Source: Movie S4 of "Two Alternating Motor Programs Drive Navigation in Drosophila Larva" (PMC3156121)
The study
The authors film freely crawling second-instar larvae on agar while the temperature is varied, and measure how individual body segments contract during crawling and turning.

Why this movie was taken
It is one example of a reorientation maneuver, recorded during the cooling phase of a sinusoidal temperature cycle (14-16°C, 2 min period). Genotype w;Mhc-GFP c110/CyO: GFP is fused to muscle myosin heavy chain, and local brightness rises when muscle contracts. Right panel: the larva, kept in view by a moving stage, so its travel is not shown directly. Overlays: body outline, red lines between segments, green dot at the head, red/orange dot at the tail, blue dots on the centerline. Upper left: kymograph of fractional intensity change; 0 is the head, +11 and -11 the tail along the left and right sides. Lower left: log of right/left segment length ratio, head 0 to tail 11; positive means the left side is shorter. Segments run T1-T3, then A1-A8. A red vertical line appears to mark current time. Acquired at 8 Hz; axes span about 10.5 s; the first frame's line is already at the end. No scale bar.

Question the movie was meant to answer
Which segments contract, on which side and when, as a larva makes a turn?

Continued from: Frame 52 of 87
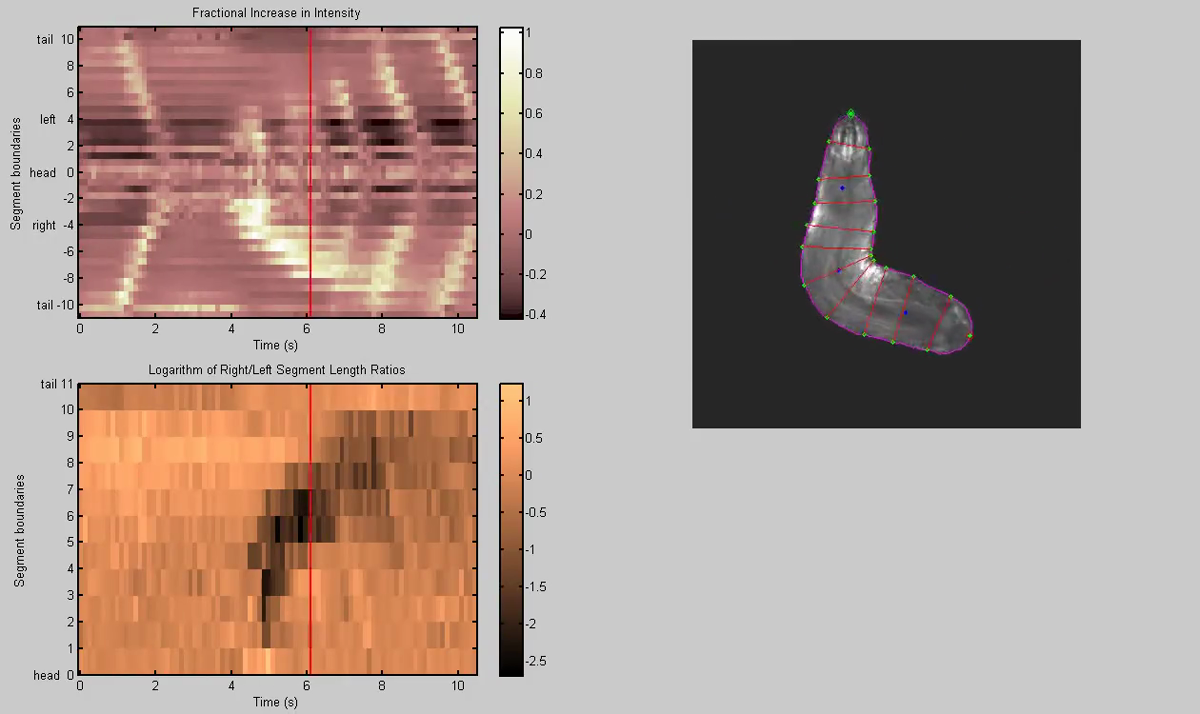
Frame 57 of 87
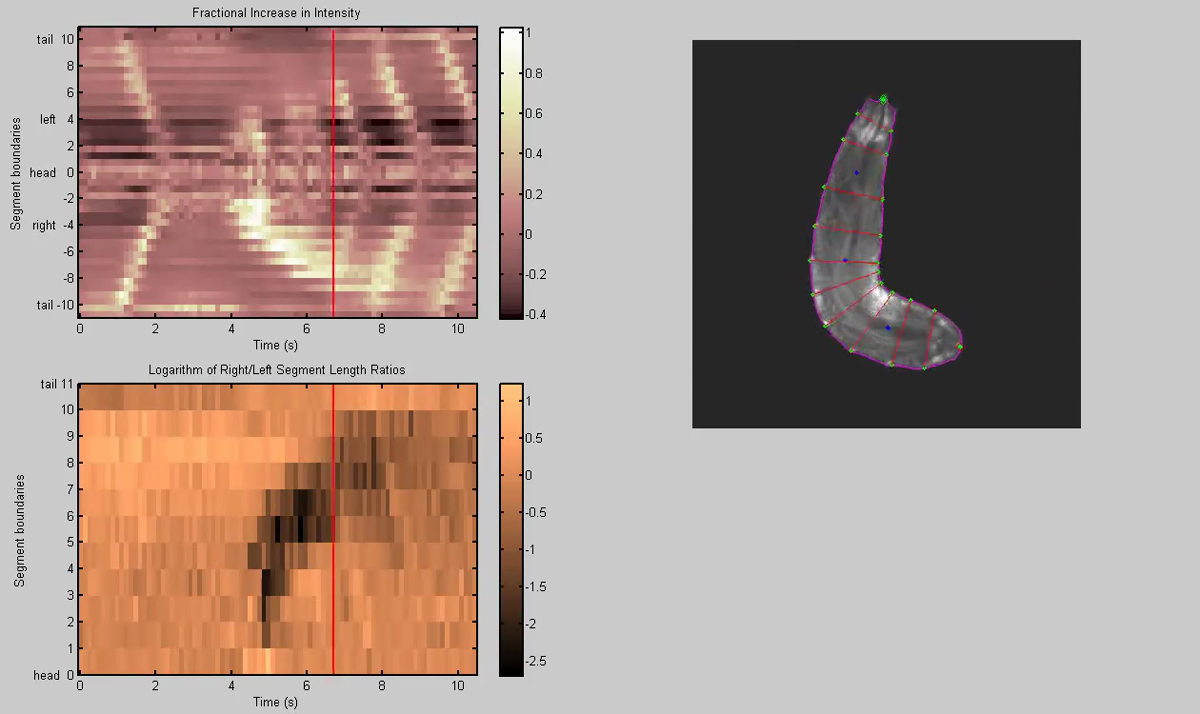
The larva resumes advancing its front along the new heading while the rear is still being drawn into the turn. T3, A1 and A2 lengthen markedly and the bright left flank of A1-A2 fades, which is what muscle relaxation under internal pressure would produce. As it extends, the whole front also swings right by about 15-20°, nearly cancelling the earlier leftward recoil. The thoracic boundaries stay close to parallel, so this is not a second turn made by bending the thorax.

On the right, the brightest muscle stays on the inner flank around A4-A5, while A6 and then A7 shorten on that side. This cancels the old left curve in the rear. A6's right side shortens before its muscle brightens much, so the rear may be partly bent passively as the front pulls it round. A3 starts to reopen on the right, so release is following the contraction backward. In other work, turning larvae showed more left-right asymmetry than crawling ones only in A1-A5 (PMC4637366), which also leaves room for passive bending behind A5.

New signal appears on the left around A3-A4, with slight shortening of A3. It may be renewed left-side contraction, although packing of the unfolding left wall could add signal.

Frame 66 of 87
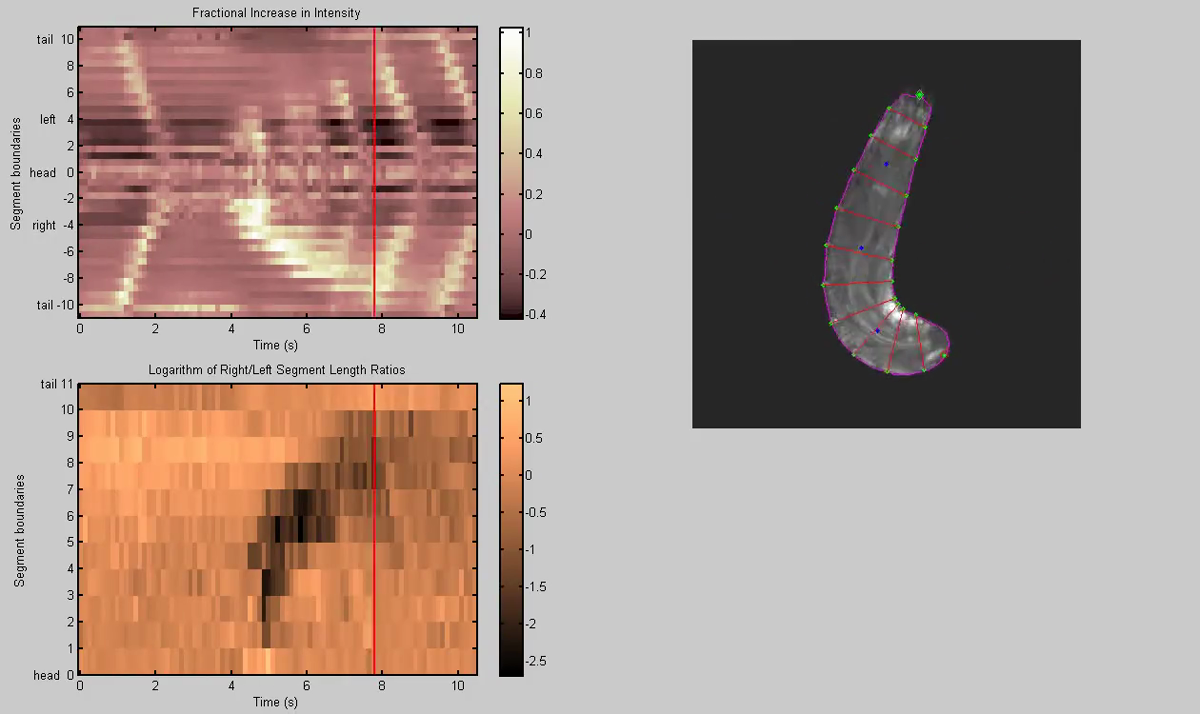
The larva takes a partial forward stride with its front while its rear enters the bend. From A2-A4, contraction runs headward through A1-A2 to reach T2-T3 by about 7.5 s. Mhc-GFP then fades and the front lengthens along the new heading. The front tilts left by about 10° as the wave passes, then about 15° right as it re-extends. The signal is stronger on the left, but right A2 brightens at the same moment, and segment boundaries in the wave crowd on both sides and stay nearly parallel, so this small wave is bilateral.

Meanwhile, the right-sided bend keeps moving tailward. A3 and A4 reopen on the right, while A5-A7 fold tightly and the tail curls rightward. Right-flank signal holds steady in A5-A6 and rises in A7 only after its right side has shortened. A5 and A6 are therefore probably contracting, while A7 may at first be folded passively. A headward wave in front thus coexists with a tailward-moving bend behind, so segmental circuits probably need not share one wave.

At the end, the tail segments begin to brighten, A7 on both sides, probably starting the next full stride just as the bend reaches the rear.

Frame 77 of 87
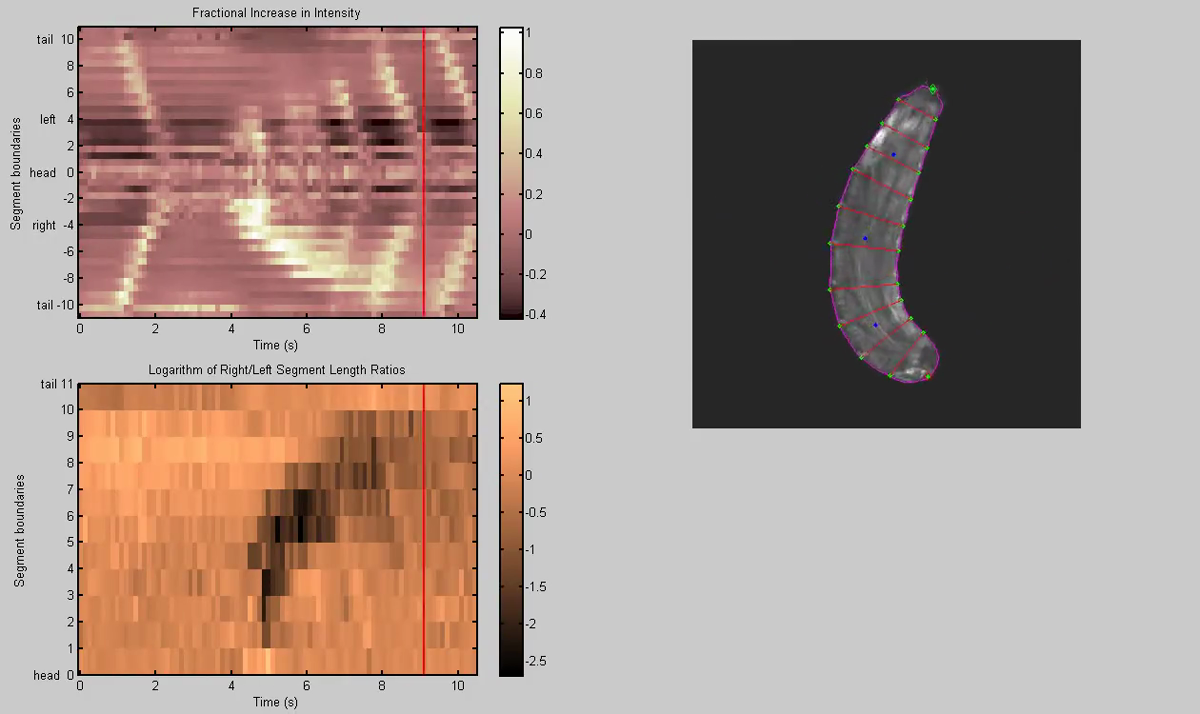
The larva goes back to full forward crawling: a bilateral wave starts in the rear and sweeps to the thorax, ending the turn. By about 8.0 s, Mhc-GFP has brightened along the outer left flank of A5-A7. The folded right flank, already bright, brightens again in the same tail-to-head order, from A7 at about 7.75 s to A5 at 8.0 s. At about 8.25 s, A3-A5 is short and bright on both sides. The wave reaches A1-A2 by 8.6 s and T2-T3 by about 8.9-9.1 s, roughly the pace of the pre-turn stride.

The tight right fold opens as the wave passes. The left side shortens toward the right, then both relax and lengthen. The right side joins the forward wave on top of its existing signal, so the new drive does not wait for the turn's contraction to end. The right-sided band runs directly into the new wave, which could reflect a handover between motor programs.

In the thorax the left flank is again brighter, the reverse of the pre-turn stride, but the boundaries stay nearly parallel, so this signal does not produce a turn and may partly reflect body roll. The rear keeps a right curve, mirroring the starting left one and supporting my reading of that as left over from an earlier turn.

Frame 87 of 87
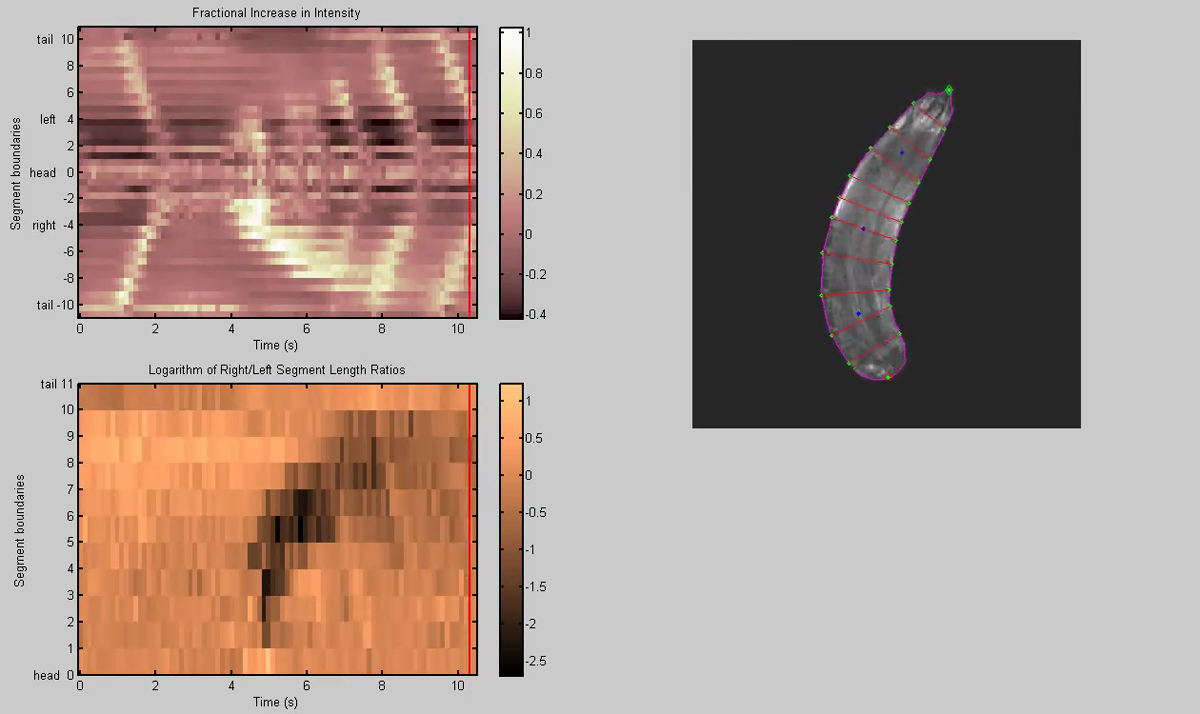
The larva crawls forward again, with a second full stride following the turn almost without pause. The thorax first extends and its left-flank signal fades. From about 9.2 s Mhc-GFP brightens at the tail, and bilateral shortening passes through A5-A7 at 9.7 s and A4-A5 at about 9.9 s, reaching A2-A3 as the record ends, with A5-A7 already lengthening behind it. The pace resembles earlier strides, so the motor circuits are probably back in their normal tail-to-head rhythm.

The rear right curve flattens as the tail is drawn forward, with length ratios weakening at A5 and A7 but not at A6, while the front drifts only about 10° further right. The left flank is brighter again in A1-A3, but boundaries crowd on both sides, so this is not a new turn. The curve therefore probably persists passively and is worked out as the rear follows the head's new path.

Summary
A Drosophila larva crawls by passing segmental muscle contraction along a fluid-filled body; Mhc-GFP brightens as muscle shortens. At 1-2.4 s, this larva makes a forward stride: both sides contract together from tail to thorax, and segments re-extend behind the wave. It then stays extended for more than a second, until about 3.8-3.9 s, when T1-A1 shorten on both sides. From 4.5 s right-sided shortening prevails, first at A2, then A3 and T2-A1, and by 5.0 s the head points roughly at a right angle to the trunk. The thorax then re-extends along the new heading while right-sided shortening moves tailward, through A4-A5 near 6-6.7 s to A5-A7 by about 7.5 s. In A6-A7 the shortening comes before most of the brightening, so the rear may be bent partly passively. Meanwhile the front makes a partial forward stride. Full bilateral waves start at the tail at about 7.7 and 9.4 s. The larva ends about 120° right of its starting heading, assuming the camera did not rotate. Segmental motor circuits probably produce both patterns, but neurons were not imaged.

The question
This larva turns right by contracting anterior segments, then shortening the right side more than the left. T1-A1 shorten bilaterally from about 3.9 s (frame 36); clear asymmetry begins at A2 at 4.5 s, then A3 and T2-A1 by 4.8 s (frame 41). The left side releases by 5.0 s while the right stays short (frame 43). Right-sided shortening then travels to A4-A5 (frames 46-57) and A5-A7 (frame 66), before symmetric waves resume (frames 77-87). The length ratios are the firm evidence for side: the right flank is also brighter in the first, non-turning stride and the left flank later, so brightness alone may partly reflect body roll. The movie answers clearly for which segments shortened in this one turn. It answers only partly for active contraction behind A5 and for turning in general: one animal, no left turn here, and no test of whether cooling triggered the turn.

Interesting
1. Two movements travel in opposite directions at once: at 6.7-7.5 s the front carries a headward wave while right-sided shortening moves tailward behind it. Local circuits may run separate programs. I am fairly sure of the movements, unsure of the circuitry. In other work the isolated nervous system produced left-right asymmetric activity, strongest in T3-A5 and often accompanying tailward waves (PMC4637366). Calcium imaging of motor neurons in turning larvae would test it, and would show whether A6-A7 are driven or merely folded.

2. The turning bend reaches the rear just as the next forward wave starts there, at about 7.7 s, and the right side joins that wave while still shortened. This could be a handover between programs or a coincidence from one trial; confidence is low. Measuring the delay across many turns, or silencing posterior motor neurons during the tailward phase, would test it.

3. The rear's left curve outlasts a full symmetric stride, although the trunk ahead of it straightens, and a right curve remains after the turn. Curvature may persist passively while the rear follows the head's path. Moderately sure; compare posterior curvature with the earlier head path, and record motor activity on both sides for hidden asymmetric tone.

